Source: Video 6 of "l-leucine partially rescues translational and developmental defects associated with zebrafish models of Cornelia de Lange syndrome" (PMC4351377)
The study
The authors inject 1- to 2-cell zebrafish embryos with morpholinos that reduce the cohesin subunits Rad21 or Smc3 or the cohesin loader Nipbla/b, or with a control morpholino. Embryos are raised in medium with L-leucine, or with D-leucine as the inactive control, plus 1 mM L-glutamine, and the authors examine development and protein synthesis.

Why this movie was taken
It belongs to a set of supplementary videos used to observe the heartbeat of embryos by ordinary brightfield stereoscope. One embryo is shown in a single panel, in transmitted light. No fluorescent marker or stain is described; the colours are those of the lamp and of the embryo itself. The file has no individual caption and the frames carry no labels, so which morpholino and which leucine form this embryo received is not known. Its age, the frame interval and the scale are not given.

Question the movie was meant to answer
What do the heart region and the heartbeat look like in this embryo, and how fast and how regular is the beating?

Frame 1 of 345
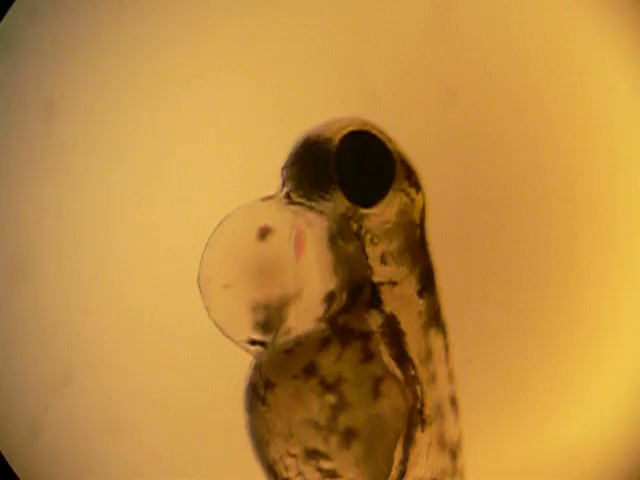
This zebrafish embryo has severe pericardial oedema: fluid has ballooned the sac around its heart into a clear dome between the head and the yolk, nearly as wide as the yolk itself. Normally, pacemaker cells at the venous pole, where blood arrives from over the yolk, trigger a wave of contraction through atrium and then ventricle, driving blood out beneath the jaw to the gill arches and body. By about two days the heart has looped, bringing the chambers side by side in a snug cavity. Here I see no looped pair of chambers. A small, elongated patch of haemoglobin-tinted blood lies within a faint, pale band running lengthwise through the sac, probably a thin, stretched heart. The patch shows that red cells have formed, but not that they circulate.

Densely pigmented eyes and melanophores over the yolk and sac suggest at least two days of development, so a simply younger, unlooped heart is unlikely. Cohesin or Nipbl loss is known to disturb heart development through altered gene expression, and the study asks whether L-leucine, which stimulates TOR-dependent translation, helps. Oedema fits such a defect but is not specific to it, and this embryo's treatment is unknown. One still cannot show whether the heart beats; motion of the blood patch should tell.

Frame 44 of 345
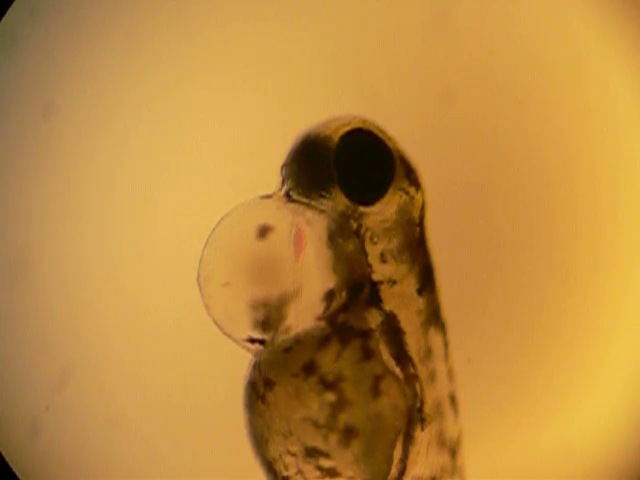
The heart beats once in this interval, weakly. Around frame 22 the pooled red cells reach toward the yolk for a few frames: the yolk-side tip lengthens by less than a tenth of the pool, then snaps back, while the rest of the embryo keeps still. This is muscle at work, because a stagnant pool would not lengthen and recoil by itself.

The beat does not empty the pool. In a normally pumping embryo the tint would leave the atrium as it filled the ventricle, with each chamber visibly changing size. Here the same red cells stay in the same segment, and none is seen travelling on to the jaw or the yolk. A weakly contracting wall could explain this, as could a stretched tube that only rocks blood back and forth. One beat gives no rate yet. The oedema does not visibly change, as expected for fluid that builds up over hours.

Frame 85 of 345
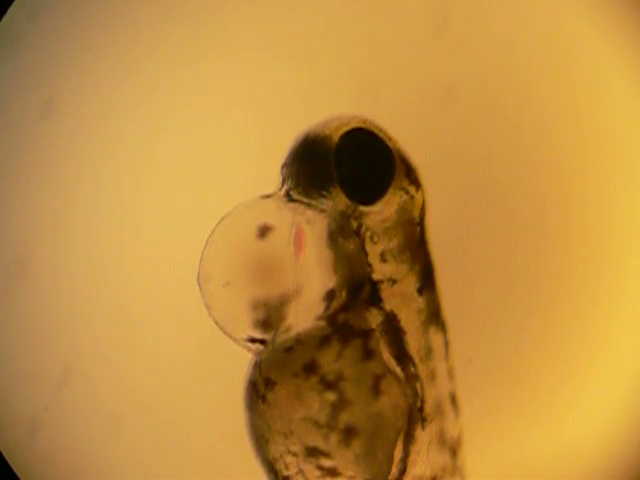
The heart beats twice more, around frames 50 and 78, so contractions return about every 28 frames. Each time the pooled red cells stretch a little toward the yolk over a few frames, recoil quickly, and then rest for most of the cycle. Pacemaker cells are therefore probably still firing and the muscle still answers, but the pool neither fills nor empties. The fault lies in pumping rather than in arrest.

The swollen sac keeps its size, and the head and trunk show no obvious breakdown. Zebrafish embryos can survive for several days without circulation (PMC7554775), because at this small size oxygen reaches the tissues by diffusion through the skin. A heart that beats without visibly moving blood can therefore coexist with a living embryo. Stagnant blood alone cannot say whether weak muscle or the shape of the tube is at fault.

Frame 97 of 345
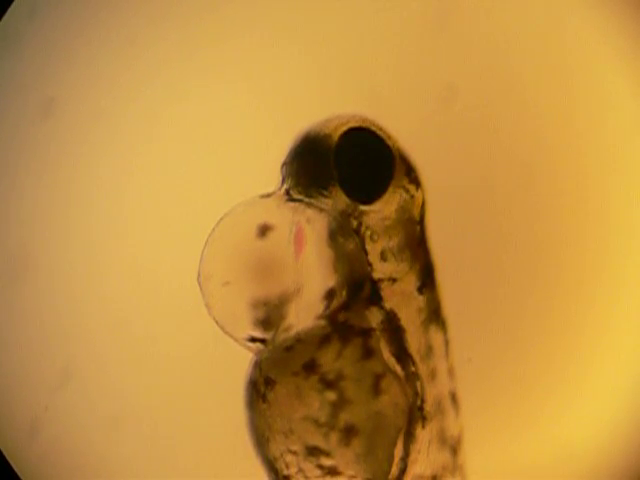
The heart is resting between beats over this short stretch. The pooled red cells stay in one spindle-shaped segment of the tube, with none of the quick stretch and recoil toward the yolk that marked each earlier contraction. With beats about 28 frames apart, twelve frames fit easily inside the quiet part of the cycle, so this stillness is a pause and not a sign of arrest.

If the movie was recorded at an ordinary video rate, which is not stated, these twelve frames last about half a second. Other zebrafish hearts beat about 137 times a minute at two days and 171 at three (PMC13262856), so a normal heart would have completed about one cycle in this time. The long rest therefore points to a slow beat as well as a weak one. Slow firing by the pacemaker or impulses that fail to spread could both cause it, and the movie cannot tell them apart.

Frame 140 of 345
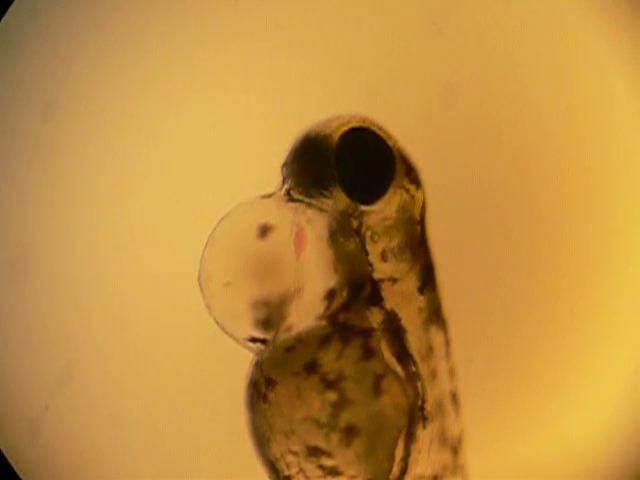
The heart beats twice, around frames 105 and 133, again 28 frames apart. During each beat the jaw-side part of the pool narrows slightly, by well under a tenth of its width, while its yolk-side end fills and lengthens; then the tip springs back. Red cells are therefore probably pressed toward the yolk, opposite to normal ejection beneath the jaw. Alternatively, another part of the tube contracts and tugs the whole segment lengthwise.

Young zebrafish hearts normally let some blood run backward until their valves mature (PMC6831700), so a stretched heart with poor valves could do this readily. No tint spreads beyond the pool in either direction, so each beat only shuttles the same cells within one segment. The tube on the yolk side also stays without visible tint, so few red cells seem to be arriving. Poor venous return probably accompanies the poor output, because blood that is not pumped out cannot come back to refill the heart.

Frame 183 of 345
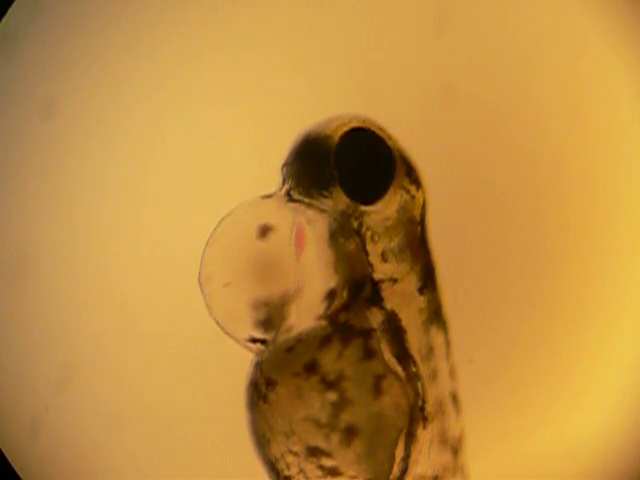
The heart beats once in this interval, around frame 160, about 27 frames after the previous beat. The yolk-side tip of the pooled red cells lengthens and recoils within a few frames while the eye, jaw and sac wall stay still, so the movement belongs to the heart and not to the whole embryo. The slimmer, smoother pool at the end comes between beats and is within image variation, so it is not read as another contraction.

Cardiac muscle can therefore still be excited and shorten a little, on a steady schedule. The failure is one of pumping: the same red cells are pressed and released without being ejected. Weak force, poor valve action or stretching of the tube could each explain this. A heartbeat restored without useful circulation is known from other zebrafish, in partly rescued *tnnt2a* mutants whose blood cells stay stacked in the chambers (PMC6918781).

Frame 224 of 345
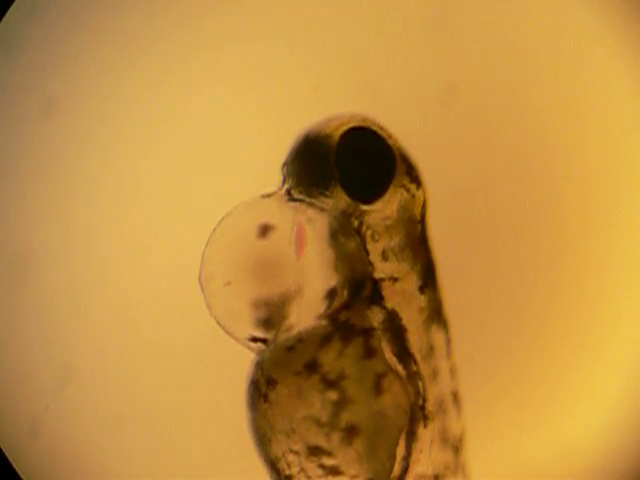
The heart beats twice, around frames 186 and 213, spaced 26 to 27 frames apart, so its rhythm remains regular. At frame 186 the pool is drawn to a long point toward the yolk; two frames later that end is short and blunt, as the tube recoils past its resting length. It neither ejects the pooled red cells nor takes in new ones.

The pool lies in the half of the tube nearer the jaw and tapers at both ends, so the lumen is probably narrow on either side of it. One likely reason is mechanical: the heart is anchored at its arterial and venous poles, and as the sac swells those poles are pulled apart, drawing the heart out into a thin string. A segment this thin holds little blood, so even muscle that still shortens would eject almost nothing. Whether stretching caused the failure or followed from an already weak heart cannot be told here.

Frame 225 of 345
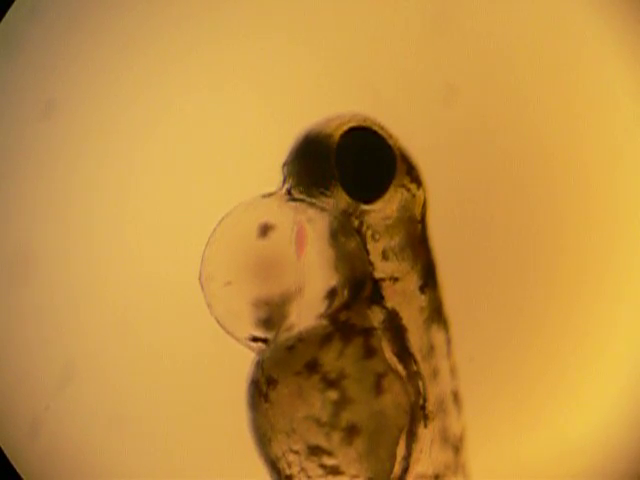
The heart is in the quiet phase between beats and shows no visible change across this single frame step: the pooled red cells keep the same place and tapered outline. The last contraction was about a dozen frames earlier, so stillness is expected here.

The pool does show something about the heart's lining. Its haemoglobin tint stays sharply confined to the tube, while the fluid filling the sac around it remains clear. The endocardium and muscle wall are therefore probably intact enough to hold red cells, and the swelling looks like accumulated watery fluid rather than bleeding into the sac. Such fluid could come from poor drainage when circulation fails, or from water entering through a weakened skin barrier; these frames cannot separate the two.

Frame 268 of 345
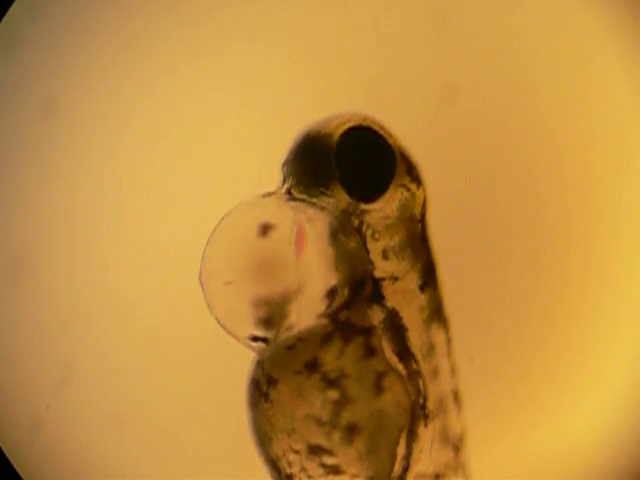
The heart beats twice, around frames 239 and 267, 28 frames apart, and again neither ejects nor refills visibly. In each beat the pooled red cells reach toward the yolk and then recoil, bowing slightly away from the trunk as they do. The interval ends just after the second stretch has peaked.

The tube is therefore sloshing its blood, but only a little: the tip moves by about a tenth of the pool's length at most, and the cells stay in the jaw-side half. This small to-and-fro movement fits a contraction that is too weak, or a tube too stretched and narrow, to drive red cells onward. Leaky valves could add to it, since nothing seems to hold the cells at the end of a squeeze. Complete arrest is excluded, because the movement is confined to the heart and keeps the same steady timing.

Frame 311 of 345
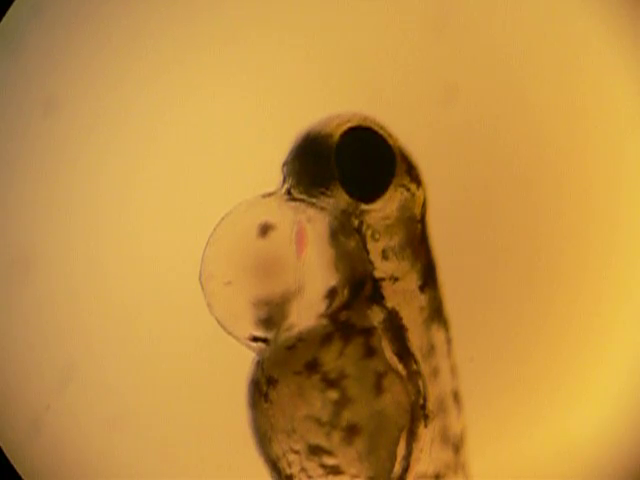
The heart beats once, around frame 295, about 28 frames after the last beat. The yolk-side end of the pooled red cells lengthens for a few frames and then recoils, but no blood leaves the jaw-side half of the stretched tube. The slimmer pool seen soon after the beat is not clearly a contraction, because it sets in abruptly as the image itself shifts in tone.

The head and trunk also stay still, so the embryo makes no visible swimming movement or twitch here. Embryos are often anaesthetised for filming, though this is not stated for this movie. Tricaine, a common choice, blocks sodium channels and at high doses can slow or weaken the zebrafish heart, so it could contribute to the weak, slow beat. It would not readily explain the large oedema or the drawn-out tube, which take hours to develop and point to an older circulatory or developmental failure.

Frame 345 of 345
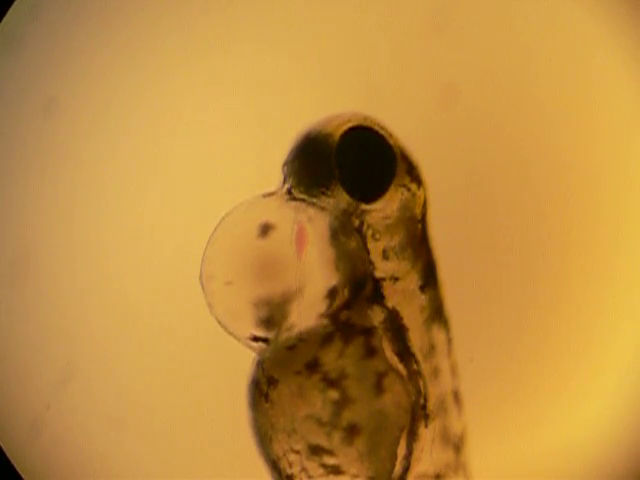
The heart beats once more, around frame 323, again 28 frames after the one before, and ends the movie holding the same pooled red cells. Twelve weak contractions can be counted in all, 26 to 28 frames apart and about 27 on average, so the rhythm is regular. At 25 to 30 frames a second, which is not stated, that is roughly 55 to 66 beats a minute, under half the rate of normal embryos at two to three days (PMC13262856). Each beat only rocks the pool toward the yolk and back. Effective pumping is therefore very unlikely, though arrest is excluded.

The embryo has formed red cells, a tube that contains them and a working pacemaker rhythm, so the visible failure is in moving blood. A healthy control embryo would not be expected to look like this. Knockdown of cohesin or Nipbl is a plausible cause, probably through misregulated heart genes or reduced translation, but the movie cannot identify the morpholino or show whether leucine was given.

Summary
In a healthy zebrafish embryo, a wave of contraction runs from the venous pole through atrium and ventricle, sending blood to the gill arches and body. Here the heart is a thin, apparently unlooped tube stretched through a hugely swollen pericardial sac, with a small pool of haemoglobin-tinted red cells in its jaw-side half. The heart still beats, weakly and regularly: twelve times between frame 1 and frame 345, the pool's yolk-side tip lengthens by about a tenth of the pool or less, recoils within a few frames and then rests. As it lengthens, the jaw-side part narrows slightly. The pool never visibly empties, refills or leaves its segment. The sac fluid stays clear and the sac keeps its size, as expected if oedema builds over hours. The head and trunk neither swim nor visibly break down.

Pacing and some muscle shortening therefore survive, but blood is probably not circulating effectively, through weak contraction, backward movement of blood, or a tube too stretched to pump.

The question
The movie answers most of it. The heart region shows severe pericardial oedema, a string-like heart and pooled blood, already present in frame 1 and unchanged in frame 345. Beats fall near frames 22, 50, 78, 105, 133, 160, 186, 213, 239, 267, 295 and 323. They are 26 to 28 frames apart, averaging 27.4, so the rhythm is regular; frames 85 to 97 and 224 to 225 lie between beats. The frame rate is not given. At 25 to 30 frames a second the rate would be about 55 to 66 beats a minute, against about 137 at two days and 171 at three in normal embryos (PMC13262856). Embryos in two other videos of this set beat every 11 to 12 frames, so if filmed at the same rate this heart is beating at about 40% of theirs. Complete arrest is excluded; effective pumping is very unlikely. Treatment is unknown for every video, so the defect cannot be assigned to a morpholino or to leucine.

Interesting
1. The heart appears unlooped and drawn out. Looping may have failed first, as in most Nipbl-deficient zebrafish (PMC3201913), or swelling may have stretched a formed heart; dioxin-exposed hearts loop and then unloop into a line (PMC3240621). The shape is fairly certain, its origin is not. Time-lapse of a *myl7*:GFP heart from one to three days, with chamber-specific myosin staining, would show which came first.

2. The red cells occupy one tapering segment, with none visible further along the tube toward the yolk. They may be trapped in a narrow ventricle, or the embryo may have few red cells; *nipblb* knockdown reduces circulating erythrocytes (PMC7294146). Confinement is clear, its cause is a guess. *gata1*:DsRed imaging, o-dianisidine staining and tracer injection would separate trapping from anaemia.

3. Each beat moves the pool toward the yolk, away from the outflow, while its jaw-side part narrows. The squeeze may push blood backward through poor valves, or another segment may contract and tug the tube lengthwise. The movement is certain, its mechanism is not. High-speed imaging with a calcium reporter such as GCaMP, with the wall labelled, would show where each beat starts and which way it runs.

4. The beat is steady but apparently slow. Slow pacemaker firing, as in the *schneckentempo* mutant (PMC4335124), or anaesthetic could explain it, as could impulses that fail to spread to this segment. Recording calcium at the venous pole and in the pool segment together, before and after washing out any anaesthetic, would separate these.

